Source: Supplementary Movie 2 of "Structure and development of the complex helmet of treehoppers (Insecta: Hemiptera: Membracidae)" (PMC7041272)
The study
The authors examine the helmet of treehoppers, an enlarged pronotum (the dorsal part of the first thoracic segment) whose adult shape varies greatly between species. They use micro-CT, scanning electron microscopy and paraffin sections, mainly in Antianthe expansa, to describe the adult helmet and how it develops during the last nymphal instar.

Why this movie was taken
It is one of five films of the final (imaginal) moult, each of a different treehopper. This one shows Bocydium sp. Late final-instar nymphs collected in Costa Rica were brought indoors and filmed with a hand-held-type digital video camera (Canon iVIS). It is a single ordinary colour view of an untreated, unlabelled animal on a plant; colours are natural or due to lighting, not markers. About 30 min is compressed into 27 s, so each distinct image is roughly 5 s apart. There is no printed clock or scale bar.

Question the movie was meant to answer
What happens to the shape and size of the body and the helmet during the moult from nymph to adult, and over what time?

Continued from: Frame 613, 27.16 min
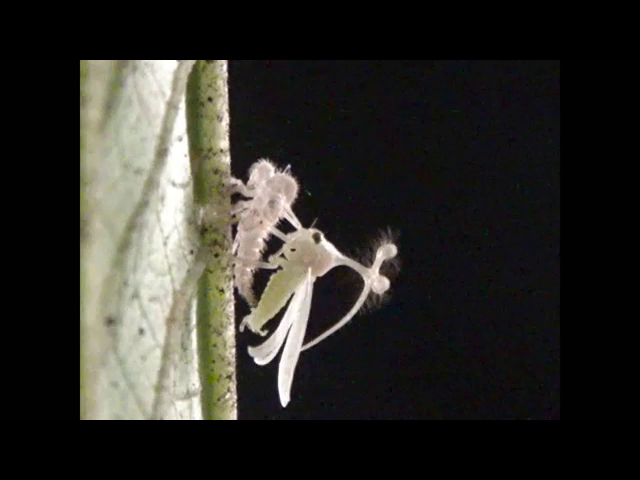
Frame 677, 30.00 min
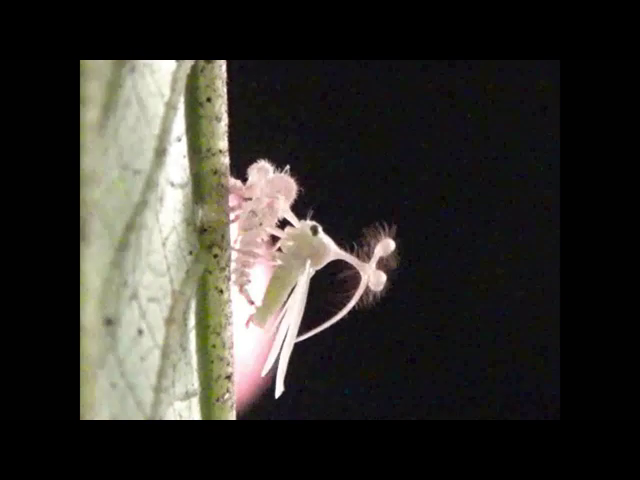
The adult is finishing its wing expansion, while its helmet has already reached its plateau. The forewing turns partly back at once, and a third pointed blade separates between it and the second wing by about 27.3 min. The pale second wing loses its curled tip by about 28.1 min, then straightens and swings in beside the forewing, ending perhaps 10-15% longer in outline. Haemolymph is probably opening its last folds. With three blades in view, either of the shorter two could be a hindwing or the opposite forewing.

The near forewing keeps its length; its brief broadening and later narrowing fit rotation at the base. The legs hold their grip.

The globes and the spine's smooth arc do not change, although the wings still hide the spine's tip. The late pink cast comes from an object behind, and no tanning is visible. The helmet therefore takes its main adult form within about 26 min, mostly after the body leaves the skin, with its visible form set before darkening.

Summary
The moult unpacks an adult that was already built: cuticle probably made and folded beneath the nymphal skin is pushed out and smoothed, presumably by muscle contraction and haemolymph pressure. The helmet emerged first. Its setae projected through the skin by about 1.1 to 1.4 min, its hooked spine sprang free at about 2.0 min, and it then stood on a stalk with collapsed setose lobes. The head and thorax followed by 7.6 min, and at least two pairs of legs were free by 10.7 min. The adult then hung backward, anchored by its abdominal tip, while its legs probably stiffened. From 16.2 to 16.5 min it sat up and gripped the shed skin, and by 16.8 min its abdomen was out. The wings lengthened quickly from about 15.4 min until 23 min, with repeated postural shifts. The spine lengthened slowly during the backward hang, paused after the abdomen came free, and lengthened again from about 19.2 min. The lobes rounded into globes by 24.8 min and widened slightly until about 26 min. The last visible wing curl opened by about 28.1 min and straightening continued toward 30 min, with no visible tanning.

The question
The movie answers this partly: the sequence and timing are clear, but the final size is not. A compact, bristly pronotal hump (0 min) gives way to a stalked helmet with collapsed lobes (16.15 min), and then to globes and a curved spine (30 min). Most visible helmet expansion follows complete ecdysis, between about 19 and 26 min, although the spine gained roughly a quarter in outline between 11.4 and 16.2 min. The body does not appear to lengthen beyond the nymph, so the main gains are in helmet and wings. The visible spine is about half as long again at 30 min as the whole spine was at 16.15 min. A single view, no scale bar, changing tilt and a hidden spine tip prevent true measurement. Folding inside the nymph is inferred here, though other work reports that the treehopper pronotum develops as a complexly folded structure under the last nymphal cuticle (PMC9174728).

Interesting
The wings expand well before the globes, although both presumably share the same haemolymph. The study's film of Antianthe expansa also shows the wings extended before the helmet takes its final smooth shape. I am confident of the order but not of its cause: narrow stalks may restrict flow, or globe cuticle may resist unfolding. Pressure recordings, dye injection and stiffness tests on freshly freed adults could separate these.

The spine lengthens almost entirely between the stalk and its bend (18.55 to 21.6 min), while the piece beyond the bend gets no longer and stays hooked until the wing hides it at about 22 min. This suggests base-to-tip unfolding. I am fairly sure of where the gain lies, less of the mechanism, and the fate of the hook is unseen. Tracking painted marks from two cameras, with serial sections, would test it.

Long setae already project from the emerging helmet within about 1.4 min, and from lobes that are still collapsed (16.15 min), so the setae may be stiff before the cuticle bearing them unfolds. I am sure they project, but stiffness is a guess. Electron microscopy and bending tests of setae and lobe cuticle at successive stages would test it.

